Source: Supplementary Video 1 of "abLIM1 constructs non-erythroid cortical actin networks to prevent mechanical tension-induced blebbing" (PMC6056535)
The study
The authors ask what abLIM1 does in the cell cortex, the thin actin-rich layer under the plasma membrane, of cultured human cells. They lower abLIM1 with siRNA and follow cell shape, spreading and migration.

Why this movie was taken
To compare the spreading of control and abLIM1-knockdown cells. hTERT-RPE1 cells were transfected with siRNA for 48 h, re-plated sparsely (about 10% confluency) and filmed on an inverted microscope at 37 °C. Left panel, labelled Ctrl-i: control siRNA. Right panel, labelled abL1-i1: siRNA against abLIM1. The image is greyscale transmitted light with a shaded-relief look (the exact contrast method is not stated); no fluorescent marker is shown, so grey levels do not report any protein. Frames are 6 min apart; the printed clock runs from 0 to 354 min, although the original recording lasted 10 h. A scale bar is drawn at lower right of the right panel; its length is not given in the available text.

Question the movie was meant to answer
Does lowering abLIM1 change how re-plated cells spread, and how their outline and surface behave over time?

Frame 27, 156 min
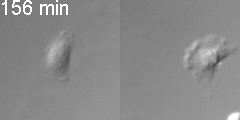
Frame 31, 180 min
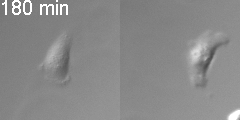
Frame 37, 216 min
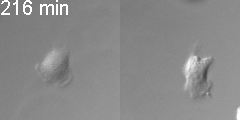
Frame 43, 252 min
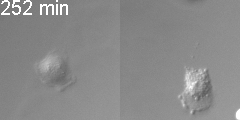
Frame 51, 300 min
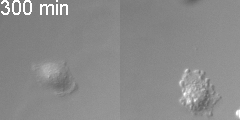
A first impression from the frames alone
The collapsed end re-extends within one 6-min step and lands almost exactly where it was before. At 210 min this end has a tip. At 216 min it has collapsed to two horns with faint threads ahead of them. By 222 min a thin process with a ruffled paddle reaches nearly the former tip position, and by 228 min this region has filled to a broad, knobbed end. The distance regained is about one rounded-cell diameter in 6 min, far faster than the first radial spreading. Inference: retraction fibres and residual adhesions may act as tracks, as is known for re-spreading after mitotic rounding. Alternatively, pressure may reinflate a collapsed but still connected tube. The control also leaves threads at 216 min but does not regain its old outline. A poorly held cortex may therefore refill old territory that a normal one abandons.

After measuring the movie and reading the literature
Collapsed cell end sometimes refills its old ground
One end of a human cell lacking the cortex protein abLIM1 collapsed and, six minutes later, had pushed out again over nearly the same ground, but so full and fast a return followed only 3 of 46 large retractions counted in three such cells.

What cannot be settled comes first: whether threads guide the return, whether actin or pressure drives it, and whether abLIM1 loss matters. These need markers, fibre cutting, faster frames and many cells. None is available here.

The event itself is real. In the abLIM1-knockdown cell the upper end stood at y 33 at 210 min, had fallen back to about y 53 at 216 min with faint threads ahead, and was at y 28 at 222 min. About 16 um was regained in one 6-min step, if the bar is 20 um. The regrown end refilled 82%, then 97%, of the lost area, and turning the lobe by 30 degrees destroys the match. Focus, drift and repeated frames do not explain it.

It is neither exact nor typical. The tip overshoots by a few pixels, and only 41-50% of the loss since the broader 204-min outline returns. The retraction just before was regained by at most 8%, the next by about 30%, and the end was abandoned by 252 min. Counting every large retraction, at least 70% was refilled in one frame in 3 of 46 knockdown events: 1 of 5 in this cell, and 2 of 28 and 0 of 13 in the two cells of Video 3. The clearest repeat is Video 3, frames 72-74, with 87% refilled.

A weaker bias is commoner. The lost side is refilled more than other directions in 35 of 46 knockdown retractions. That fits tethered ends, with the new process covering the thread positions, but equally an end that stays active.

Controls gave 0 of 10 full refills, against 8 of 46 within two frames. Nine of those ten come from one steadily migrating cell, the main-movie control regained 50% of its single large loss, and its whole-edge score equals its knockdown neighbour's, 0.57. A role of abLIM1 in refilling is therefore not shown.

The best account is one turn of the cycle the authors describe. Their Fig. 2b shows this cell but skips 216 and 222 min; Figs 3 and 4 and Supplementary Figs 2-6 do not address refilling. The nearest paper opened, PMC7614879, describes daughter cells re-occupying the mother's footprint along retraction fibres. What remains is a small interphase example of a known kind, of low to modest interest.

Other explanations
(1) Lasting polarity of the long axis or end: the cell re-protrudes where it already tended to protrude, with no track. Not excluded; refill at the lost end beats the opposite end in 32 of 46 events, which argues against a symmetric axis but not against a persistently active end. About 40%, overlapping with the main account.
(2) Pressure reinflation of a connected tube: cortex is weak and blebbing needs myosin (Fig. 4), but two horns and no tube are seen at 216 min and the regrown end is a flat paddle. About 15%; untested.
(3) Focus loss or lift-off: sharpness unchanged, horns and threads visible. About 5%; a thin sheet below contrast is not wholly excluded.
(4) Drift or frame error: under 2%.
(5) Knockdown-specific refilling: NOT shown. Full refill 8 of 46 versus 0 of 10 is a small difference from 3 and 2 cells; 28 of the 46 events come from one cell and 9 of the 10 control events from one persistent migrator, so events are not independent. The one qualifying main-control retraction is 50% refilled, above its knockdown neighbour's median of 32%, though by thin spikes. The whole-edge score is equal in the main movie (0.57 each) and overlaps in Video 3 (control 0.31, knockdown 0.33 and 0.50).

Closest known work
Nearest: PMC7614879 (opened, passages): after mitosis daughter cells respread along retraction fibres and re-occupy the mother's footprint. Same geometry; differs in being division, not an interphase end collapsing and regrowing within minutes. PMC6056535 (source, opened): same cell, same cycles and oscillation; no measurement of footprint reuse. PMC8257581 (opened, passages): MDCK cells lay footprints that draw them back and oscillate on tracks; whole-cell and hours. PMC4167701 (abstract only): lamellipodial cycles and filopodia adhesions. Left as new: a few interphase, weak-cortex examples with a refill percentage; the mechanism is not new and not tested.

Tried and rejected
Whole-edge retracing score: no difference in the main movie (0.57 each) and inflated by edge jitter. Event count: full refill is rare and does not establish a knockdown effect; no p value given because events within a cell are not independent. Rotation and opposite-end tests cannot separate tracks from lasting end polarity. Focus, drift and repeated frames not supported. Overlaid track lines disturb some Video 3 masks; frame 15 of the right cell is doubtful. A check failed and gave no data.

